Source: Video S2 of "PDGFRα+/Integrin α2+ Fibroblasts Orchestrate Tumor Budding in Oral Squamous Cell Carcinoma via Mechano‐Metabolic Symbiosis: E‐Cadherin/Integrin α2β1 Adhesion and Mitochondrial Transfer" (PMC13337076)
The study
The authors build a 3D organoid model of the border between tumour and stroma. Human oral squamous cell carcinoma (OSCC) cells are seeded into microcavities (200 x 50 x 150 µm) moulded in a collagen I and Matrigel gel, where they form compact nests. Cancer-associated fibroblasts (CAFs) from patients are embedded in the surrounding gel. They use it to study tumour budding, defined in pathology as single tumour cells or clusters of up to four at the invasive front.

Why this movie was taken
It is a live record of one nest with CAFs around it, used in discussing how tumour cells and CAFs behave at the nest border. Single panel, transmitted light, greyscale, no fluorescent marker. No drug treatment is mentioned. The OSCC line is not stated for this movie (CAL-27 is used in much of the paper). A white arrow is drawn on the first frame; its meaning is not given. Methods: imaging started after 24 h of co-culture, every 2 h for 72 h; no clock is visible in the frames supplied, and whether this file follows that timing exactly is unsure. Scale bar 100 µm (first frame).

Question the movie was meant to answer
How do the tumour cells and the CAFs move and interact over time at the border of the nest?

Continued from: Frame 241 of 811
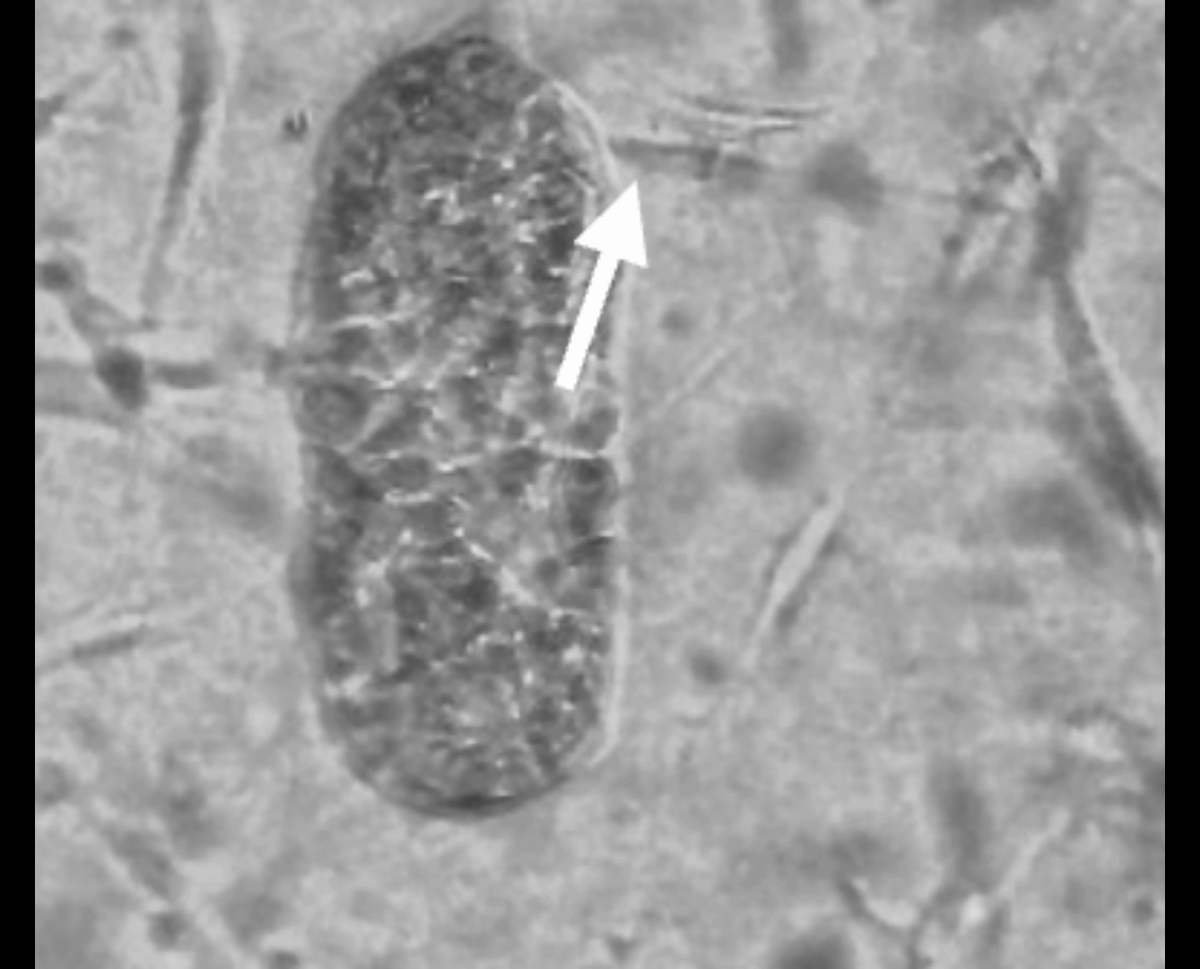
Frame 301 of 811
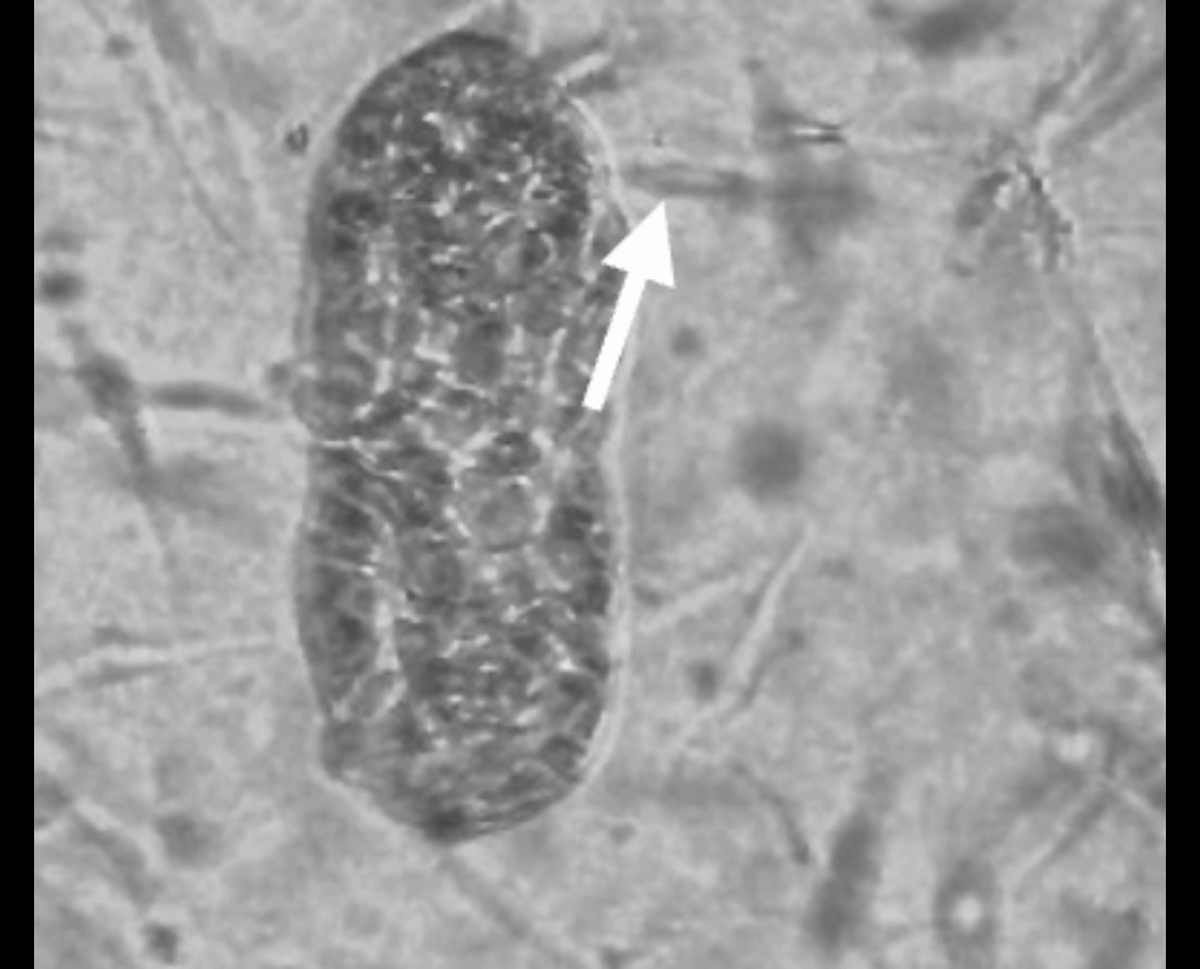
The carcinoma nest is bending and reshaping as a cohesive sheet. On the flank opposite the arrow, the rounded cell first flattened into a smooth edge, then bulged again above its cleft, where a CAF process, now lens-shaped, still points. That recurrence makes local CAF influence plausible, but the process persisted while the bulge was flat, so its presence alone does not explain it. The arrowed flank developed a waist at mid-length, with cells bulging above it, and the far end has become angular, with a thin strand trailing from its tip: possibly a CAF process or aligned matrix under tension. No tumour cell has left.

The arrowed spindle is fainter and its tip blurs at the border, so contact is less certain. A second CAF process has reached the nest nearby, meeting its contour some 28 µm along the border toward the rounded end, and another dark spindle now crosses behind the arrowed one, near the unmoving round body. This shoulder is therefore becoming the busiest part of the border. Elsewhere, a spindle near the lower lobe has lengthened toward the nest, and another process points at the opposite flank. A large round cell inside could be preparing to divide, but refocusing may have revealed it.

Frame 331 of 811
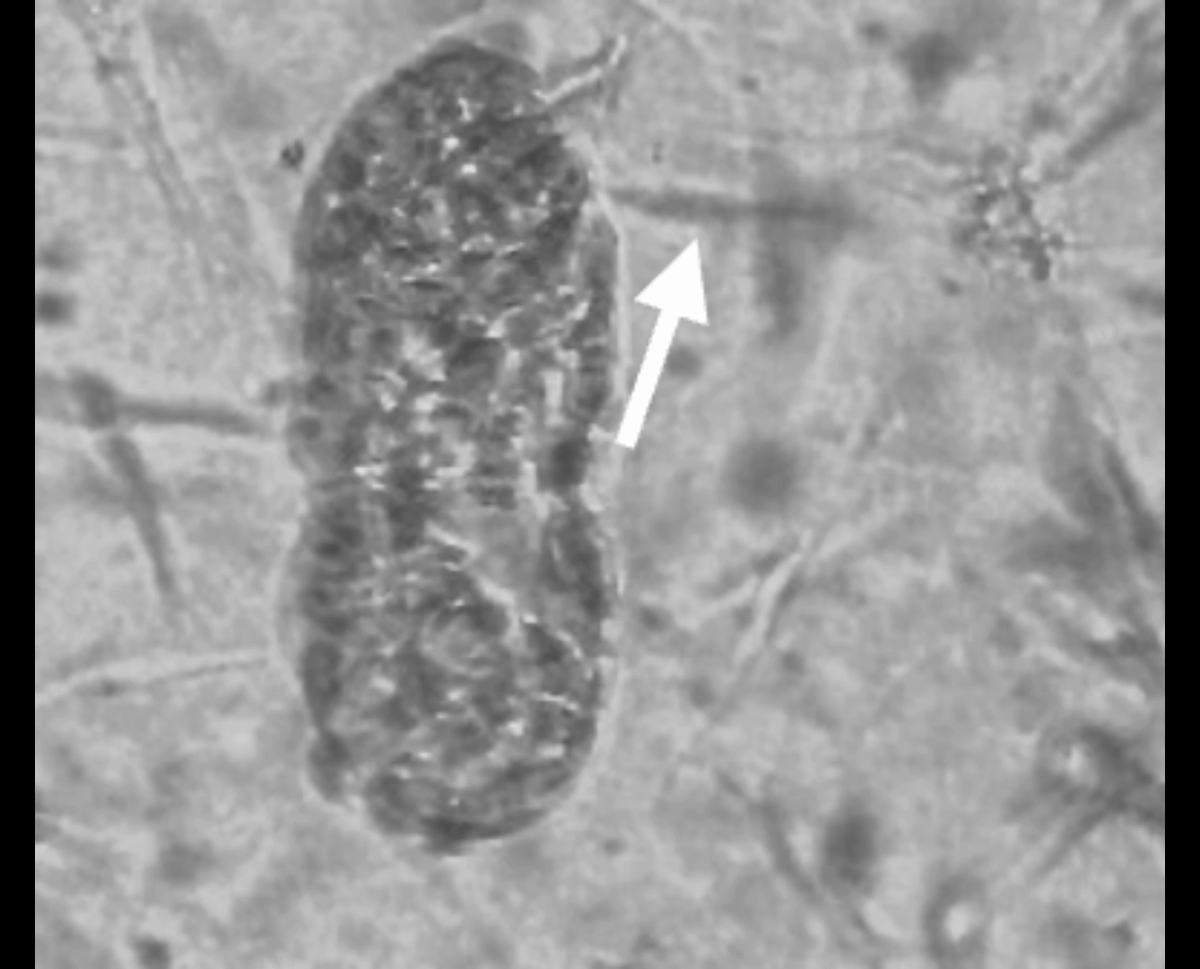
The carcinoma nest is deepening its waist: cells at mid-length now lie inward on both flanks, with broader lobes above and below, so its outline approaches an hourglass. Uneven growth, cell rearrangement or contractile tension along the nest edge could produce this. A small corner lobe at the far end is set off by a sharper cleft but remains attached; no bud has left.

The arrowed CAF spindle is now a slim, continuous strand reaching the shoulder, which strengthens the case for lasting contact, although focus may explain its sharper tip. The second CAF process, nearer the rounded end, now runs into a small notch in the nest's contour, so it probably touches the tumour cells or presses on them. Both contacts lie well away from the constriction, so direct pulling there is not an obvious cause. The spindle that crossed behind the arrowed process now lies mostly on its far side, parallel to the nest flank.

Across the nest, the CAF process still aims just above the waist, and its other arm is darker and straighter. The branched CAF beyond the arrowed process has become granular and broken up in outline, possibly rounding, blebbing or dying, or refocused. The large round interior cell is no longer recognisable; division was not seen.

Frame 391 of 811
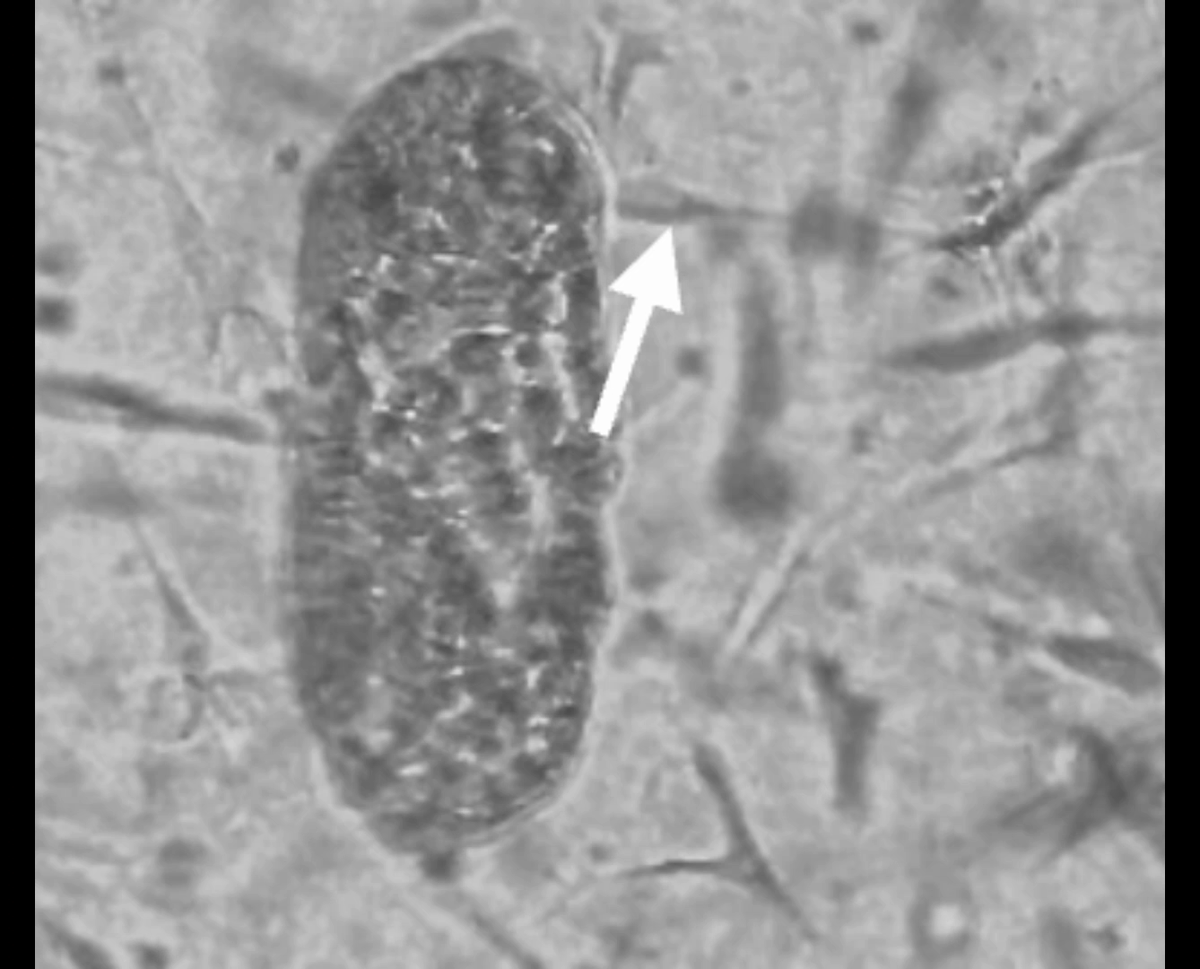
The carcinoma nest has lost its waist, which began to fill by the first new time point and was gone by the second, returning it to a nearly smooth capsule with its far corner lobe drawn in. The constriction was therefore reversible, probably through cell rearrangement and tension in a cohesive edge, although refocusing may exaggerate it. A rounded cell bulged where the opposite CAF process meets the flank, then flattened while that process stayed. A small bulge now sits on the arrowed flank below the contact, and a dark knob caps the narrowed far tip. The knob could be a protruding cell, debris or an overlapping CAF; it is not a clear bud.

The arrowed process still meets the border as a thin dark line, now with a faint pale outline beside it, as if a broader, flatter part of a cell lay just out of focus. The CAF process nearer the rounded end has swung off the nest's contour. The spindle that had crossed behind the arrowed process is travelling along the nest flank, away from that contact. Across the nest, the contacting CAF has become a straight, thick strand, separate from its former lower arm. Other spindle and star-shaped CAFs have appeared beyond the arrowed flank, by migration or refocusing. The branched CAF has drawn out again in a new direction, weakening my suggestion that it was dying.

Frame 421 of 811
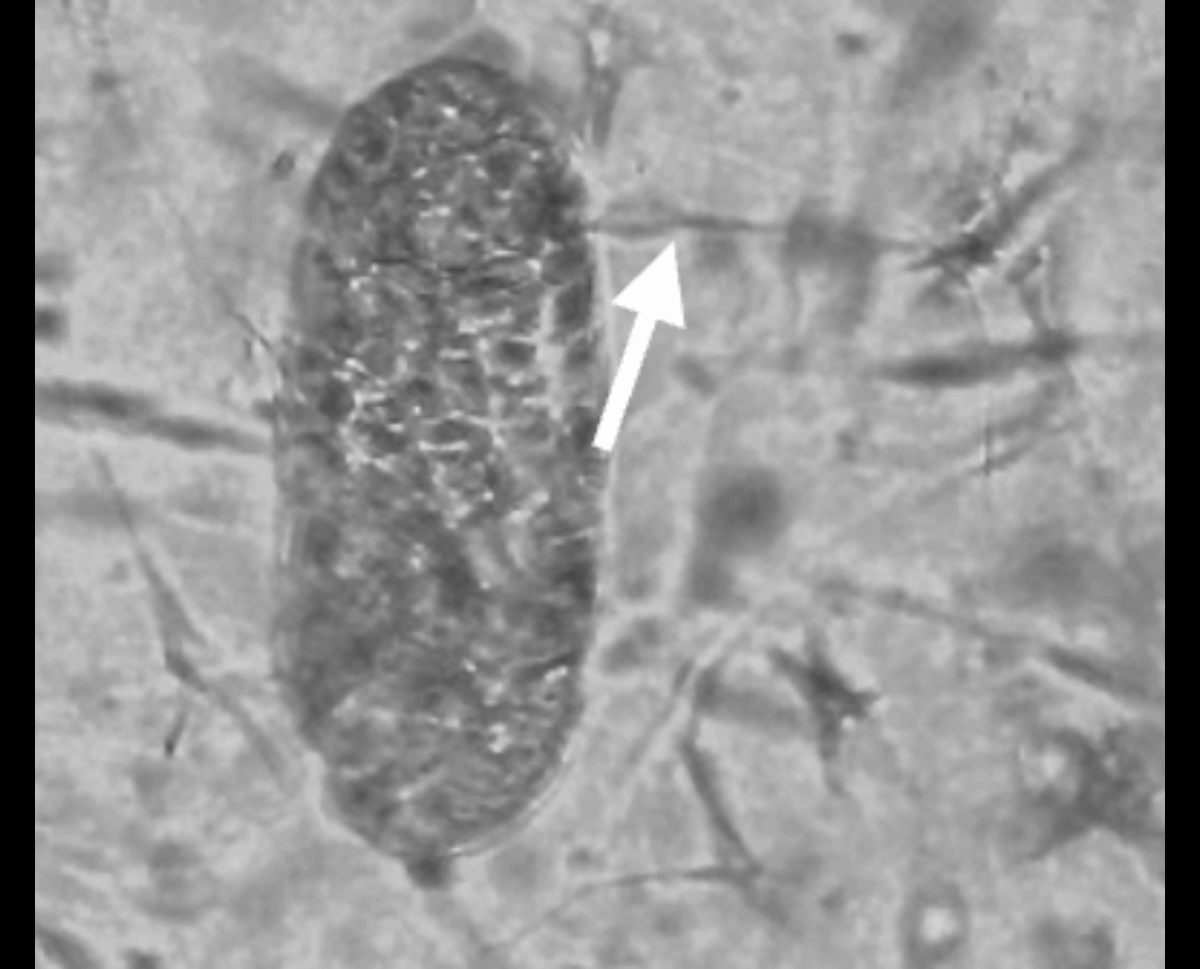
The carcinoma nest is still tightening into a smooth, cohesive capsule: the small bulge below the arrowed contact has been drawn back in, leaving an almost straight flank. The knob at the far tip persists in place, so it is not a passing bleb, but its identity remains unclear and no tumour cell has clearly left.

The arrowed CAF process is now a thin, straighter strand, with the faint pale outline still beside it near the nest. After allowing for drift, the shoulder has receded by roughly 4 µm, yet the tip still meets it. This favours adhesion, possibly under tension, though a small change of focus could shift the apparent edge as much.

Neighbouring CAFs keep moving. The spindle that was travelling along the nest flank now lies on the far side of a round, unmoving body, having probably crept past it by some 50 µm. A three-armed CAF now reaches toward the lower flank. On the other side, a CAF has lengthened toward the nest's lower corner. A small outlined body beside the lower arrowed flank could be a CAF or tumour cell, or simply refocused.

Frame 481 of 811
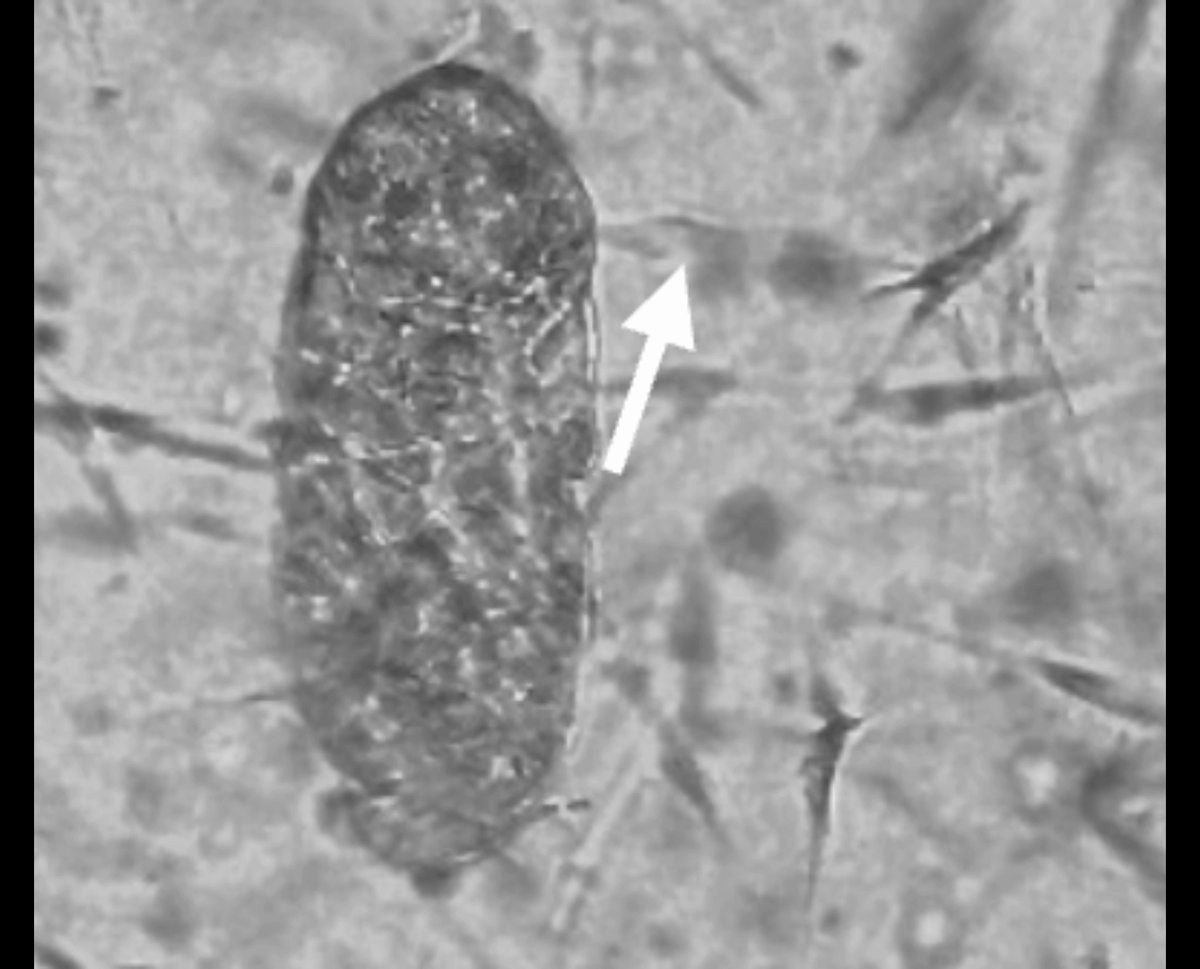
At the arrowed shoulder the thin CAF process is broadening: after one time point as a single line, it is now a pale wedge about 10 µm wide with an upper and a lower edge, both meeting the nest. A cell spreading along the contact, or one just coming into the focal plane, would look like this; the nest rim has also turned darker, so focus has shifted. Whether the wedge is the CAF itself or tumour material cannot be told.

The carcinoma nest otherwise stays cohesive. As the flanks stay nearly straight, a small lobe protrudes at one far corner and persists for two time points, still attached. A thin dark spike now projects near the opposite corner. It could be a tumour-cell protrusion or a CAF process, and the tip knob remains. None is a detached bud.

The CAF that had lengthened toward the lobed corner withdrew as the lobe formed and now probably lies beside the straight strand farther up, so sustained pulling on that corner is unlikely. The three-armed CAF gathered in its arms, then became a spindle roughly parallel to the flank, and the travelling spindle has moved on down the flank. Below the arrowed contact, a small body has lengthened to meet the same flank, suggesting a new contact. The opposite strand still touches without a bulge, weakening its proposed link to the earlier ones.

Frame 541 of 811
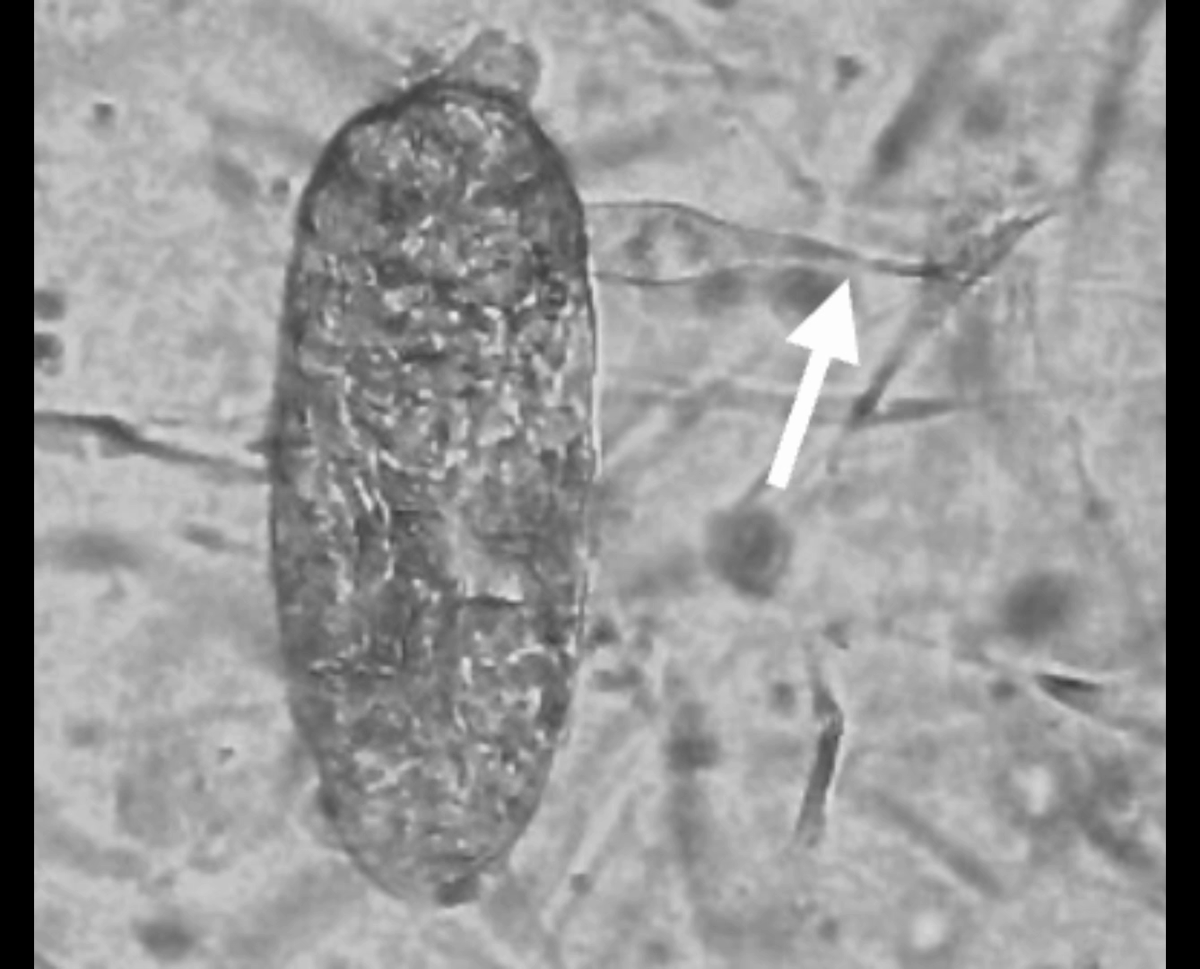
The nest's border is opening a cellular bridge into the stroma. At the arrowed shoulder, the narrow pale wedge has widened, first to about 17 µm at the nest and then into a broad spindle about 18 µm wide there, which tapers over roughly 90 µm to the branched CAF beyond. It has granular contents, perhaps including a nucleus, centred some 23 µm from the nest. The arrow shifted roughly 40 µm outward with it, so outward advance now seems likelier than inward CAF reaching. This could be a tumour cell leaving along the CAF's path, or the CAF that arrived earlier, now spread against the nest and turned outward; without a marker neither is proven. The nest's rim has also become sharper and darker, so a change of focal plane contributes to how suddenly the spindle appears. It is still attached, so not a bud.

The two dark round bodies below it stay in place while it passes, so they are separate from it.

A lumpy, outlined lobe now caps the nearby rounded end, possibly tumour cells or an overlapping CAF. The far corner lobe and spike have gone and the flanks remain smooth, so any outgrowth is local. The branched CAF extended a long arm, while the new contact below blurred away.

